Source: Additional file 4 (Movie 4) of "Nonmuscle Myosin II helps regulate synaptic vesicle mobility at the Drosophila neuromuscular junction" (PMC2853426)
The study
The authors change the level of Nonmuscle Myosin II (NMMII, gene zipper), or inhibit myosin light chain kinase with a drug, in dissected third-instar Drosophila larvae and use photobleaching (FRAP) to study synaptic vesicles inside unstimulated nerve terminal boutons.

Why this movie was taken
It is the example for larvae carrying one copy of the loss-of-function allele zip1 (elav-C155-Gal4; UAS-sytGFP/+; zip1/+), used to lower NMMII moderately. Green is synaptotagmin-GFP, expressed in neurons to mark synaptic vesicles. A single panel shows a type I bouton on muscle 6/7, by confocal microscopy with a 100x water objective. There are 60 images over two minutes, about 2 s apart, played in 9 s. Four baseline scans come first; a small region (24 x 30 pixels) is then bleached before the fifth. The bleached region is not marked; no clock or scale bar is seen in the two frames checked.

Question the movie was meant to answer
How does the synaptotagmin-GFP signal in the bleached region and the rest of the bouton behave over time in this genotype?

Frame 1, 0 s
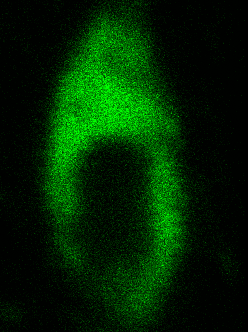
This motor nerve terminal bouton holds its neurotransmitter in a large store of small vesicles packed around its periphery, close to the membrane where they fuse when the larva drives its muscle. Synaptotagmin, the vesicle's calcium sensor, carries the GFP here, so the signal mostly reports where vesicles are, with perhaps a small share on the plasma membrane. In other work, vesicles at this synapse are mobile, but how much they owe to diffusion and how much to motors on actin is unsettled: frog motor terminals fit simple diffusion, while Myosin VI restrains vesicles in fly boutons [PMC4111356]. NMMII forms bipolar filaments that pull on actin once its light chain is phosphorylated, so it could drive this movement or organise the actin the vesicles move through. This zip1/+ larva keeps one normal zipper copy, so the motor should be reduced, not absent. Bleaching a small patch will test whether unbleached vesicles can exchange into it; loss outside the patch would suggest bleached vesicles mixing out, or bleaching from scanning.

Now the bouton is at rest and unbleached. Its vesicles form a continuous ring, with a thick pool at the tapering end and a thinner, uneven wall elsewhere. The dim core is therefore not the bleach, but a vesicle-poor interior, as electron microscopy shows for this bouton type [PMC4111356], probably occupied by mitochondria and cytoskeleton. Single vesicles are too small and crowded to resolve.

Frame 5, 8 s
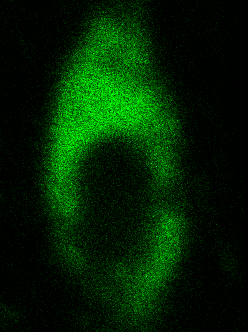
The bouton's vesicles are still there but one stretch of side wall has lost most of its glow: the bleach has destroyed GFP on vesicles there, cutting the signal to about 40% of its baseline and leaving a gap in a ring that was continuous through all four baseline scans. A real clearing of vesicles within a single 2 s step, with no matching build-up beside it, is very unlikely. Before the bleach, the thick pool and both walls kept their pattern, so at rest the vesicle population holds its overall distribution; this steady pattern cannot show whether individual vesicles were swapping places.

The gap lies in a thin part of the wall, with bright vesicles on either side along the membrane and the vesicle-poor core inward. Refilling should therefore come mainly along the wall from those two neighbours: the stretch leading to the thick pool, and a bright segment on the side away from it. The border with that bright segment is fairly abrupt, so little mixing has yet blurred it, although the wall just outside the gap is already some 10–20% dimmer, from stray bleaching light or very fast exchange. The signal left inside, from unbleached or out-of-focus vesicles, sets the baseline for recovery. The opposite wall is untouched. Nothing yet speaks to reduced NMMII.

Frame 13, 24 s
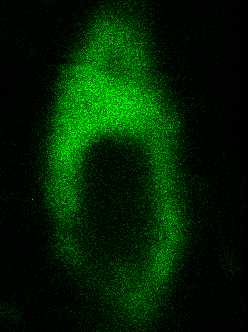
Unbleached vesicles are moving into the bleached stretch and mixing with the dark ones, so the wall looks continuous again within about 16 s, but it is only partly refilled. Corrected for the fading of the whole bouton, the stretch climbs from about 40% of its starting signal to about 65% at 16 s and 75% at 24 s, which is somewhat over half of what the bleach removed. The once abrupt border has blended away by 22 to 24 s. The bright segment beyond the gap drops meanwhile to about three quarters of its baseline, while the thick pool and the opposite wall lose only 6–7%. Scan bleaching cannot explain that difference, so this segment is probably giving up bright vesicles and taking in bleached ones. The core stays dark, so exchange probably runs mainly along the vesicle-rich wall.

This resting terminal thus keeps a substantial mobile vesicle population with one normal zipper copy. Diffusion could explain the smoothing; actomyosin forces may contribute, but this movie cannot separate them. Mobile synaptotagmin in the plasma membrane or reversible GFP darkening could add to the earliest return. The study's example bouton without a zipper change has recovered about 40% of its loss by this time, so nothing here looks slowed, though one bouton of each kind cannot settle it.

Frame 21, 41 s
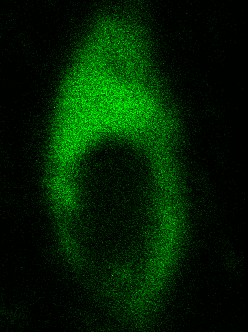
The fast phase of refilling is over, and the vesicle population now changes only slowly. The bleached wall stays continuous, and after allowing for the fading of the whole bouton it holds at about three quarters of its starting signal from 24 to 41 s. The bright segment beyond it has come down to nearly the same fraction of its own baseline and now fades no faster than the rest. Bright and bleached vesicles are thus nearly evenly mixed between these two neighbours, so further swaps between them cancel out. The stretch leading to the thick pool dims slightly more than the opposite wall, perhaps as bleached vesicles spread that way.

The thick pool and the opposite wall keep about nine tenths of their baseline, so the bleach has been shared locally and not with the whole terminal. The missing signal is therefore not simply an immobile fraction: part of it has been passed to the neighbouring wall. The pool remains much brighter than either wall, as before the bleach, so it probably holds more vesicles in that part of the optical section. Mixing proceeds without flattening the bouton's organisation: the core stays vesicle-poor, and tethers or crowding probably keep the pool in place. Nothing here isolates the effect of reduced NMMII.

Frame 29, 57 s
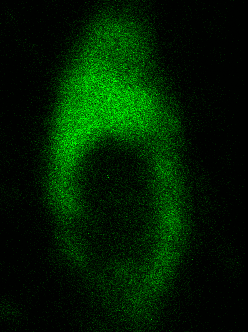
The bouton's vesicles have come close to a steady state, with at most a slow remainder of the exchange still running. The formerly bleached wall holds its signal over these 16 s while the wall on both sides of it, the opposite wall and the pool each fade by some 4–8%, as repeated scanning would cause. Holding level in a fading bouton fits a small further supply of bright vesicles, but the gain is near the limit of what one bouton can show. This plateau does not mean that vesicles have stopped moving. Once bright and bleached vesicles are locally mixed, further swaps leave the signal unchanged, so the bleach no longer reports much of the traffic.

A small dim patch within the tapering pool, visible until about 49 s, is indistinct from 51 s. Vesicles may have shifted into the space, but a slight focus change is at least as likely, since the walls' fine texture also softens. The vesicle-poor core keeps its border, so whatever confines vesicles to the periphery still holds with one zipper copy.

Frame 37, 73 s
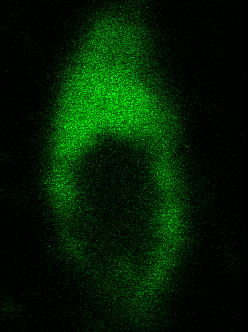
The vesicle population stays near its steady state, with no directed shift of vesicles visible over these 16 s. The tapering pool, both side walls and the vesicle-poor core keep their arrangement. The bouton goes on fading, and the thin walls fade more than the thick pool: the wall that was never bleached loses roughly twice as large a share of its signal as the pool. Because this happens opposite the bleach as well, it is not mainly exchange with bleached vesicles; a thin vesicle layer sliding slightly out of focus, on top of scan bleaching, would explain it.

Persistent unevenness is informative. The unbleached wall is weak toward the end of the bouton away from the pool, while the wall that was bleached still carries its brighter cluster just beyond the refilled stretch. Both features were there before the bleach. Free diffusion alone should even out vesicle density, so local tethering, crowding or the bouton's shape in this optical section probably maintains these differences. The weak stretch lies on the side the bleach did not touch, and its signal has only followed the general fading, so it simply holds fewer vesicles in this section.

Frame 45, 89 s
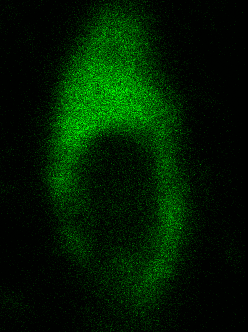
The vesicle population remains near its steady state, but the whole bouton now moves. The pool, the two walls and the rim of the core shift together toward the tapering end by about 2% of the bouton's length, and faint structures in the surrounding tissue shift the same way. The dissected preparation has therefore probably moved a little; vesicles flowing along the membrane would not carry the core and the neighbouring tissue with them. Both walls fade further during this shift, the unbleached one by about 8% and the pool by about 4%. Since the wall that was not bleached fades too, a small focus change with the movement, added to scan bleaching, is a likelier cause than vesicles leaving.

The weak stretch of the unbleached wall has still not brightened, more than a minute after the fast refilling ended. As a stretch that was weak before the bleach and outside it, it had no lost signal to regain, so it continues to mark a thin vesicle layer. A faint dim spot toward the tip of the tapering pool is discernible in several scans. If it is the patch that became indistinct after 49 s, focus is a likelier explanation for its fading than vesicles permanently filling it.

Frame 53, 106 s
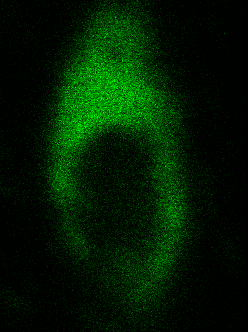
The resting vesicle population stays near its steady state. The bouton's movement has almost stopped, and the pool, the unbleached wall and the refilled stretch all hold their signal to within a few percent over these 16 s, so fading is slower too. The weak stretch of the unbleached wall still carries less synaptotagmin-GFP than the wall facing it, and at 106 s it is a thin, continuous strip: a shallow vesicle layer that has kept the same place and form since before the bleach.

The dim spot toward the tip of the tapering pool is again distinct at 96–98 s and at 106 s. Its return makes lasting vesicle filling after 49 s less likely. It is probably a small vesicle-poor structure, perhaps a mitochondrion, passing in and out of the focal plane as the bouton shifts slightly. The pool and core thus keep their organisation with one zipper copy, though this bouton alone cannot show whether reduced NMMII changes exchange.

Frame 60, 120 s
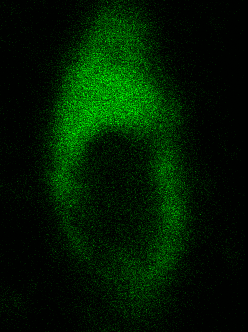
The resting vesicle population ends the recording near its steady state, with one small local change. Where the tapering pool meets the wall that was bleached, the vesicle layer looks thinner from about 108 s and is still thin at 120 s, about a tenth fainter than just before while the pool barely changes. The wall beyond it therefore stands out as a separate vesicle cluster. Vesicles may have shifted out of this shoulder, but a slight tilt or focus change that brings more of the vesicle-poor core into the section is at least as likely.

Overall, this zip1/+ bouton refilled quickly and then levelled off. Corrected for the bouton's fading, recovery was half complete about 7 s after the bleach, had replaced a little over half of the lost signal by 24 s, and ended near two thirds to three quarters. By the end the refilled stretch and the wall on both sides of it sit at the same fraction of their baselines, about 60%, below the opposite wall at 70% and the pool at nearly 80%. That is what local mixing along one wall would leave, though focus may contribute. The control example bouton reaches a similar final recovery more slowly, half complete at about 17 s, so this movie gives no sign that losing one zipper copy slows vesicles. Whether it speeds them needs many boutons.

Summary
A resting motor terminal keeps its synaptic vesicles near the membrane, around a vesicle-poor core probably occupied by mitochondria and cytoskeleton. Synaptotagmin-GFP mostly reports those vesicles. NMMII could move them by pulling on actin, or shape the actin they move through.

Before the bleach (0 to about 6 s), the ring of vesicles was continuous and uneven, with a thick pool at the tapering end. At 8 s, bleaching had cut one stretch of side wall to about 40% of its signal. Unbleached vesicles mixed back in: the wall looked continuous by about 16 s and its border had blended by 22–24 s, while the bright segment beyond it fell to three quarters of its baseline. The pool and the opposite wall lost only 6–7% by then. Change then slowed, with gradual fading of the whole bouton, a small movement of the preparation between about 73 and 92 s, and a thinner shoulder from about 108 s. The pool, walls and core persisted to 120 s. Vesicles therefore probably exchanged locally, along one wall, without erasing the bouton's organisation; diffusion and actomyosin forces cannot be separated here.

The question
In this zip1/+ bouton the bleached stretch refilled fast and incompletely. Corrected for the fading of the whole bouton, it rose from about 40% to 75% of its starting signal by 24 s, with a half-time of about 7 s, then changed little, ending near 85%. That returns two thirds to three quarters of what the bleach removed. The rest of the bouton kept its pattern but faded by about 28% overall. The wall on either side of the bleach faded more than the opposite wall and the pool, as outward mixing of bleached vesicles predicts, so the signal still missing is not all immobile vesicles. Late fading of the unbleached wall is probably scan bleaching plus a slight focus change.

Measured the same way, the study's control example recovers to a similar extent but more slowly (half-time about 17 s), and the examples with the kinase inhibitor, NMMII knockdown or NMMII overexpression recover only about 10–30% of their loss in two minutes. This zip1/+ bouton is therefore at least as mobile as the control one and far more than the other three. These are single boutons, with different shapes and bleach depths, so whether moderate loss of NMMII truly speeds exchange needs the pooled recovery curves.

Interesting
First, vesicle density stays uneven despite exchange. The stretch of wall that stays weak lies opposite the bleach and was already weak at 0 s, so trapped bleached vesicles do not explain it. Tethers, crowding or bouton shape could maintain it. I am confident of the pattern, not the cause. Three-dimensional imaging with an active-zone marker, in normal and synapsin-mutant larvae, would test this.

Second, a dim spot in the tapering pool is present at 0 and 24 s, fades after about 49 s, then returns, and lies nearer the tip at the end, in the direction the bouton moved. It may be a mitochondrion or another vesicle-excluding structure. Confidence is low to moderate; a mitochondrial marker and z-stacks would tell.

Third, the shoulder between the pool and the bleached wall thins from about 108 s, although it was already somewhat weak at 0 s. This could be a local vesicle shift, but drift or tilt is at least as likely. Confidence is low; fast volumetric imaging without a bleach would separate them.

